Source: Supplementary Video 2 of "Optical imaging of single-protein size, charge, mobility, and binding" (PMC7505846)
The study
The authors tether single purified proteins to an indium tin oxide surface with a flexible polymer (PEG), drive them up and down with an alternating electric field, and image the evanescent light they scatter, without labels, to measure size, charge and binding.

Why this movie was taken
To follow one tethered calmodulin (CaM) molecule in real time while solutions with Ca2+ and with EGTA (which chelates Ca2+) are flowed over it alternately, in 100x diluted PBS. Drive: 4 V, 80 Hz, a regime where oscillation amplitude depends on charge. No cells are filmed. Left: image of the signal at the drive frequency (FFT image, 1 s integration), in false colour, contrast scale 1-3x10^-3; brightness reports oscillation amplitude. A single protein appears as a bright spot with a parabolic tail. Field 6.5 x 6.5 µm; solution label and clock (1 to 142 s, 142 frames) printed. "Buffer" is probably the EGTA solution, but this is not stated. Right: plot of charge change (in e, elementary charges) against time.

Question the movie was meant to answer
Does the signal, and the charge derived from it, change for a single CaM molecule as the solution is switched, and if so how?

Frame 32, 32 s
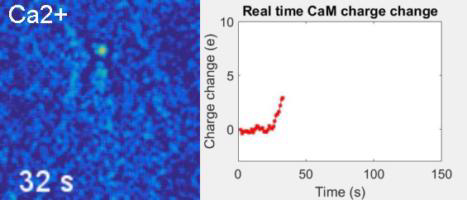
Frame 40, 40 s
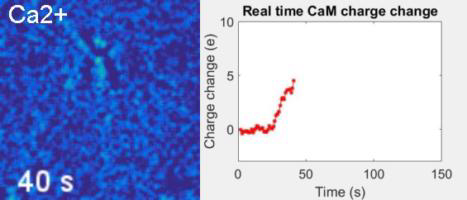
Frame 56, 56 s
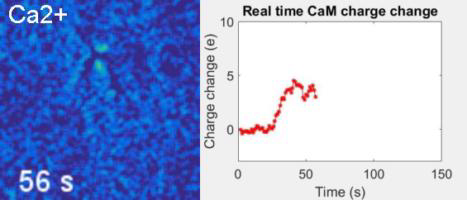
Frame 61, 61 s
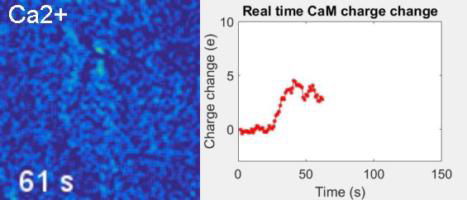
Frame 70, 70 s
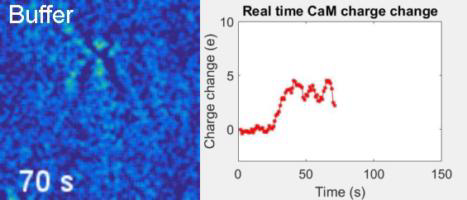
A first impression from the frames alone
In calcium the molecule's pattern splits and slides reversibly instead of only dimming. Seen: the compact buffer spot breaks into two bright parts, with a dark gap near its old position at 40 s. It slides up to about 0.25 µm away from the tail, wanders back at 49-50 and 57-58 s, and returns to its starting position at 72 s. A nearby surface mark does not move. Established: the interference pattern of light scattered from an evanescent wave depends on optical path and focus as well as on oscillation amplitude. Inference: a smaller charge alone should scale the pattern down without moving it, so mean tether height, refractive index or focus probably changes too. A new mean height would be the interesting molecular reading, because calcium-exposed hydrophobic patches could bring the protein to the surface, but the movie does not favour that over optics.

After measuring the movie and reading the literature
Protein spot slides in calcium, probably focus drift
In one filmed protein the light pattern changed shape and slid by up to about 0.3 micrometres in both calcium washes and then returned; a small focus shift of the microscope is the likeliest but unproven cause.

The cause cannot be tested directly here: the movie has no focus readout, no fixed-charge particle and no second molecule. What follows concerns one molecule.

Does calcium only dim its pattern, as a smaller oscillation should? No. In 2 of 2 calcium pulses the pattern slides away from its tail and changes shape, and in 2 of 2 washes it comes back. The head sits at 52.1 px in the first buffer, reaches about 42 px at 40 s (0.3 µm), nearly returns at 49-50 and 57-58 s, and is back by 72-73 s. The pattern gains two lobes, a dark gap and an upper-left arm. A dimmed buffer pattern leaves 62% and 44% of variance in the two pulses, against 9% between the first two buffers; shift plus dimming leaves 38% and 24%. A faint ring stays still. The first reader saw correctly.

The reader's interpretation, that something besides charge changes and that optics is likelier than the molecule, is supported too. Dimming and displacement separate at 70-71 s and 114 s. The head also moves in constant buffer, past its starting position, so displacement is not unique to calcium. The paper's 7 V run, where the tether should be fully stretched, shows the same reshaping in 2 of 2 calcium panels while brightening (by eye).

In a simple optical model, added defocus of -0.09 to -0.21 µm describes the calcium averages better than phase or height change in 3 of 3, and synthetic defocus is recovered to within 0.05 µm. Sixty nanometres of height moves the model head only 0.05 µm. Defocus displacing features under oblique light is published.

Evidence against focus: the model leaves 64-83% of variance unexplained, a plain shift fits it better, and its predicted head movement is smaller than seen. Defocus does not produce the 4 V dimming in the model, so a real fall in amplitude remains plausible. The anti-IgG movie, with a solution change but no calcium, barely moves, which favours an ion-dependent phase effect or a gentler flow. I put focus at 60%, phase at 22%, stage motion at 10% and a molecular height change at 6%.

The paper prints the reshaped snapshots without comment and measures a mean over a 10x10 pixel region, so shape could leak into charge and size. I could not show that it does: the test against the plotted trace depended on lag. This is a caution about measurement, not new calmodulin biology.

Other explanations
1) Optical phase change between scattered and reference waves (ITO or double layer in 1 mM Ca2+ versus EGTA, or mixing with the ITO's own 80 Hz background): about 22%. For: phase alone improves every displaced epoch over dimming, background falls about 20-25% in Ca2+, bare ITO does give an FFT background (Supp Fig 10), and it would explain why the anti-IgG movie lacks the effect. Against: fits worse than defocus in 3 of 3 Ca averages; bulk index change of up to 1e-3 gives no shift in the model; drift within unchanged buffer.
2) Sideways stage motion, alone or with focus change: about 10%. For: best one-parameter fit in the model. Against: shift plus scale of the real buffer pattern still leaves 38% and 24%; ring fixed, though it may be dirt in the optics rather than on the sample.
3) New mean height of calmodulin: about 6%. For: moving toward the surface has the right sign. Against: 60 nm, nearly the full tether, moves the model head about 0.05 µm against 0.18-0.3 seen; allowing any height from 0 to 63 nm leaves C1far at 0.970.
4) Dimming plus noise or display artefact: under 2%.

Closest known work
PMC11831467 (passages opened) is nearest: oblique bright-field illumination turns defocus into a near-linear lateral displacement. Same principle; differs in being 45 degree bright field of cells and nanodiamond markers, with no protein or ion switch. PMC12100722 (passages opened): under total internal reflection, particle contrast depends on coverslip Z; no slide tied to solution. PMC9051210 (passages opened): evanescent single-protein imaging with a camera to help find focus; no pattern slide in the passage seen. PMC4680891 (passages opened): plasmonic image theory; nothing on defocus in the passage seen. PMC7747464 (listing only): tethered particle oscillation. Left as new: only the unremarked coupling of pattern shape to the Ca2+ switch in this dataset.

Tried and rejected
Dimming-only fit: fails. Optical models without low-pass blur: about 80% unexplained, dropped. Height-only change: no improvement in any Ca average. Whether the published charge trace follows pattern position inside the Ca2+ plateau: correlation depends on the lag (-0.73 to -0.03 in Ca1, sign change in Ca2) and did not beat a circular-shift null at lag -2; no claim. Within Ca2+ the head is brighter when less displaced (Spearman 0.61, n=58), 0.35 at buffer-like positions against 0.50 in buffers 1-2 and 0.40 in buffer 3; but frames are autocorrelated, peak tracking is noise-biased, no such link exists within buffer (rho -0.01 and 0.09), and the optical model predicts no matching dimming, so this remains unproven. The authors' exact region could not be reconstructed.

